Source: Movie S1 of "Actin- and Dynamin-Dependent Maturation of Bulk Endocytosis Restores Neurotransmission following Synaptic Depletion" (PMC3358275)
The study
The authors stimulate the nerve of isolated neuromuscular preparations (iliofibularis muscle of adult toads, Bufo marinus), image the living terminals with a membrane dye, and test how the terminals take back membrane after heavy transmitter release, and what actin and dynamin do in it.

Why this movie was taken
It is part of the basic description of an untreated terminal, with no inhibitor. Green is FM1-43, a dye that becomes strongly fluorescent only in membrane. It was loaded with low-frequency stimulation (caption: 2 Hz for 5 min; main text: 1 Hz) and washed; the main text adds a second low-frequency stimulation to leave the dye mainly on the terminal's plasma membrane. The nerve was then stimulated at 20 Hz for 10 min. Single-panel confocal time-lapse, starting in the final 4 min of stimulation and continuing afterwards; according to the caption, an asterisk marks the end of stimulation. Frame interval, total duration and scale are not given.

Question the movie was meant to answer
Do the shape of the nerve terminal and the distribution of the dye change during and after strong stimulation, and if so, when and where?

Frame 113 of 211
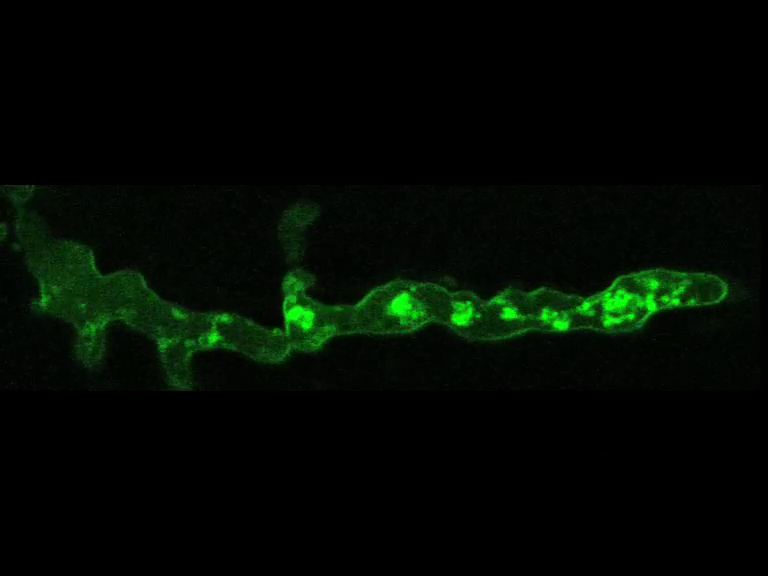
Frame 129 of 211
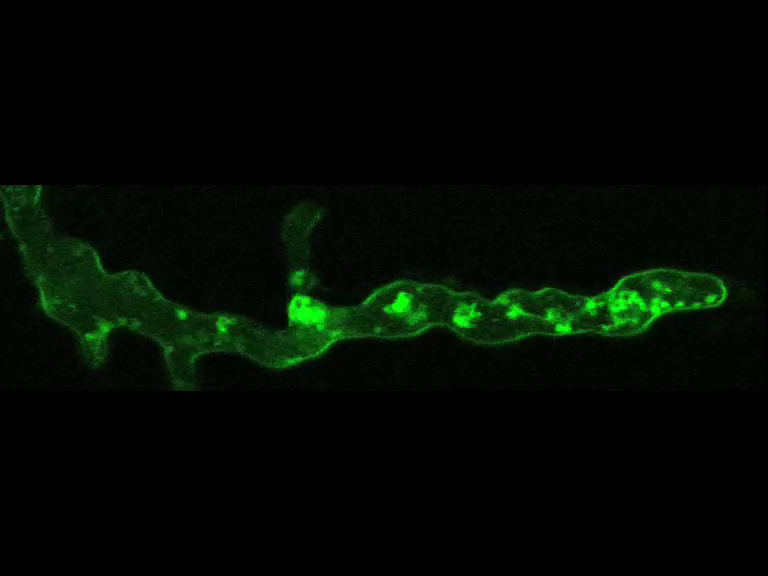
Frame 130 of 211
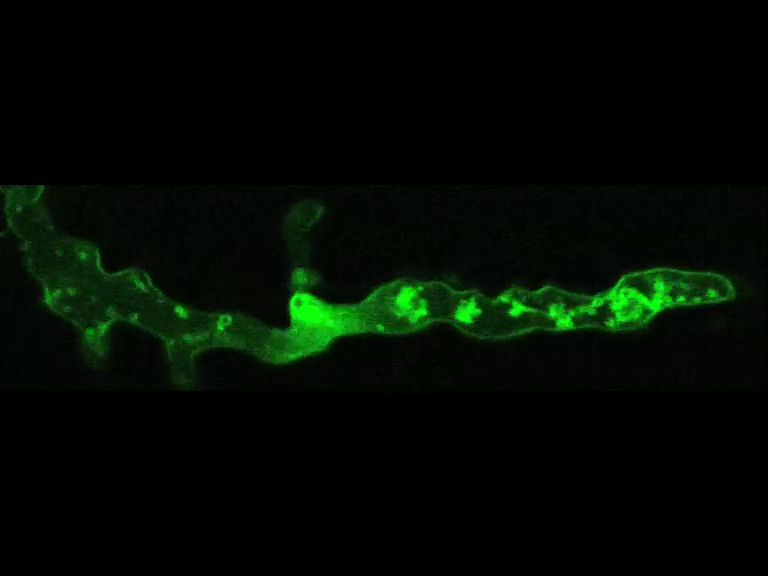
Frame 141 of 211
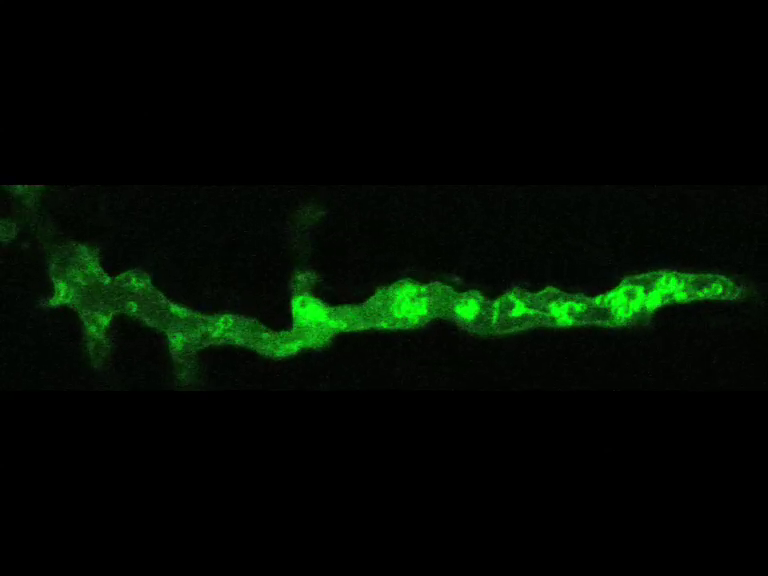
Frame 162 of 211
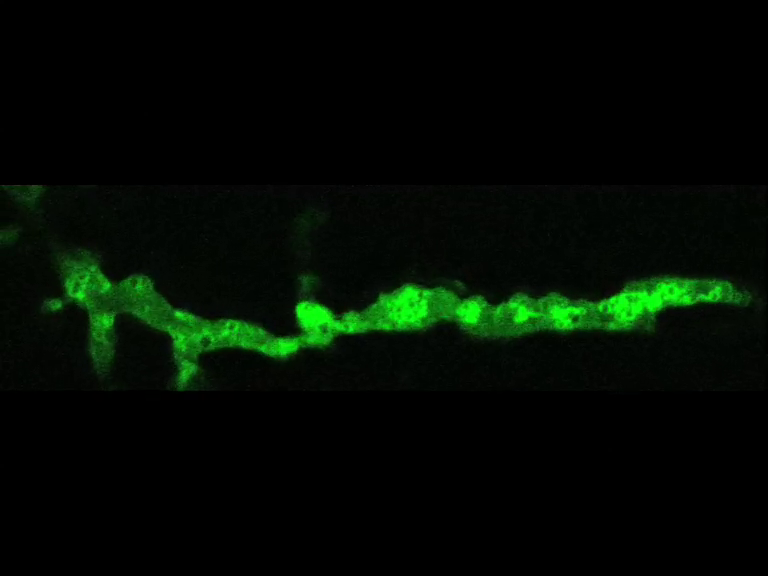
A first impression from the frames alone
Diffuse dye-bearing material erupts at the bend and spreads both ways along the terminal. Seen: cytoplasm at the bend is dim at frame 127. Faint haze lies beside the bend mass at 129, bright haze fills the bend at 130, and it extends into the large varicosity and proximal branch by 133-141 while distal cytoplasm stays dark longest. Known: FM1-43 fluoresces in membrane, so a freely dissolved dye is an unlikely source. Inference: either a local store breaks abruptly into many sub-resolution vesicles that mix along the terminal, or local damage lets dye reach mitochondria and other internal membranes. An abrupt, single-site conversion would differ from the slow, distributed vesicle budding usually pictured after bulk retrieval.

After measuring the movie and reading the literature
Dye haze starts locally as swollen terminal collapses
In the one untreated toad nerve ending filmed, dye haze suddenly filled the cell interior at a single bend within one or two frames of the swollen ending starting to shrink, and haze later built up elsewhere along it; the cause was not tested.

First the limits. This is 1 event in 1 untreated terminal; neither other movie is a fair repeat. The tests that would name the cause (impermeant marker, lower light dose, restimulation, EM) cannot be run on this file, and the bend is partly saturated.

What is seen: after strong stimulation the terminal swells, dark inside and crisply outlined, with bright membrane lumps in its varicosities. At frame 129 faint haze appears beside the lump at the bend, and at 130 it fills the bend: interior signal at x=330 goes +2, +56, +123 against noise near 3. No separate jump in frames 96-211 is half as large. Over the next frames haze extends some 9-10 µm each way. It is not a gain step: cytoplasm elsewhere does not brighten at 129-130.

Two corrections. The haze does not spread from the bend through the whole terminal. Distal sites start at 131-134, some before nearer ones; the proximal branch comes last, at 137-145, without distance order; single-source diffusion fits poorly. And the reader missed that the terminal begins to shrink at about this time: step 129-130 is the largest area drop of 100 tested, -4.17%.

That coincidence must be stated with care. The same step contains a 3 px frame shift, two segments narrow slightly one frame earlier, and two-line fits place the turn at 125-127. Haze and collapse start within a few frames of each other; their order is unresolved.

Cause is inferred. A store that breaks into vesicles should empty, but bright bend pixels rise from 103 to 537 and stay above the starting count through 149, and total signal rises 9%. Clipping and the possible focus change weaken this. I lean to a local membrane failure in a swollen, illuminated terminal (about 35%), with store break-up (27%), the authors' terminal-wide retrieval starting earliest at the bend (20%) and an optical-section change (12%) all open. Against failure: dye was washed out, the terminal later forms rings like those in other terminals, and control preparations recover transmission.

The source paper already reports rising interior fluorescence following collapse and plots it. Its stills jump from 500 s to 750 s here and from 800 s to 1000 s in another terminal, so the onset is not shown. I found the point origin neither there nor in ten searches. S2 shows no eruption by eye, but its automatic scan was too noisy to count as a control; S3 is a rotating model. Fast, unsaturated z-stacks with an impermeant marker through several collapses would settle it.

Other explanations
(1) Bend store breaks into many small dye-bearing vesicles that mix (reader's first inference): about 27%. For: starts beside the bright mass; near field flattens as in mixing. Against: bright bend pixels rise 103 to 537 and stay above 103 through 149 (clipped); several µm in 1-2 frames is fast for crowded vesicles (inference); single-source diffusion fits poorly; EM puts 84% of labelled vesicles within 350 nm of cisternae (Fig. 3C).
(2) Terminal-wide retrieval during collapse, the authors' account, with the bend earliest: about 20%. For: separate later haze sites; width turns about or before haze; hazy end state in other terminals. Against: the bend jump has no equal elsewhere.
(3) Focus shift or collapse brings out-of-plane bright membrane into view: about 12%. For: frame shift, neck and tip sharpness changes at 129-130. Against: other regions do not brighten then; haze evolves over following frames.
(4) Dye entry through stretch-activated channels: about 5%. FM1-43 does this in sensory neurons, but with external dye.
(5) Gain change or display scaling as sole cause: rejected for 129-131.

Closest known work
Nearest: PMC3358275, the source (opened), which already reports the rise of intraterminal fluorescence with collapse in the same terminal. What is left as new is only that in this one terminal the rise starts at one point and does not clearly wait for collapse. PMC1779769 (opened): FM1-43 permeates mechanosensitive channels and labels cytoplasm of cultured sensory neurons; external dye, no collapse. PMC2908741 (opened): vesicles shared along hippocampal axons, about 4% of pool per minute; slower, not one burst. PMC5964096 and PMC4302650 (abstracts only): dye entry after membrane damage in other cells. Ten searches returned no paper, judged by titles and openings, with a point-origin FM1-43 haze in a nerve terminal; the glycerotoxin paper cited by the source was not found and was not read.

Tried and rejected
Global gain or focus step as sole cause. One-source diffusion. Simple conserved transfer out of the bend mass (clipped, so weakened not excluded). Ordered outward wave. Exact order of haze and collapse: not resolvable, so my earlier statement of coincidence is narrowed. S2 as a quantitative negative control: failed, jumps up to 58. Exact timing: 72 frames span nominally 4 min before the asterisk (frame 73), yet Fig. 1A labels imply roughly 10 s per frame afterwards, so seconds are approximate.

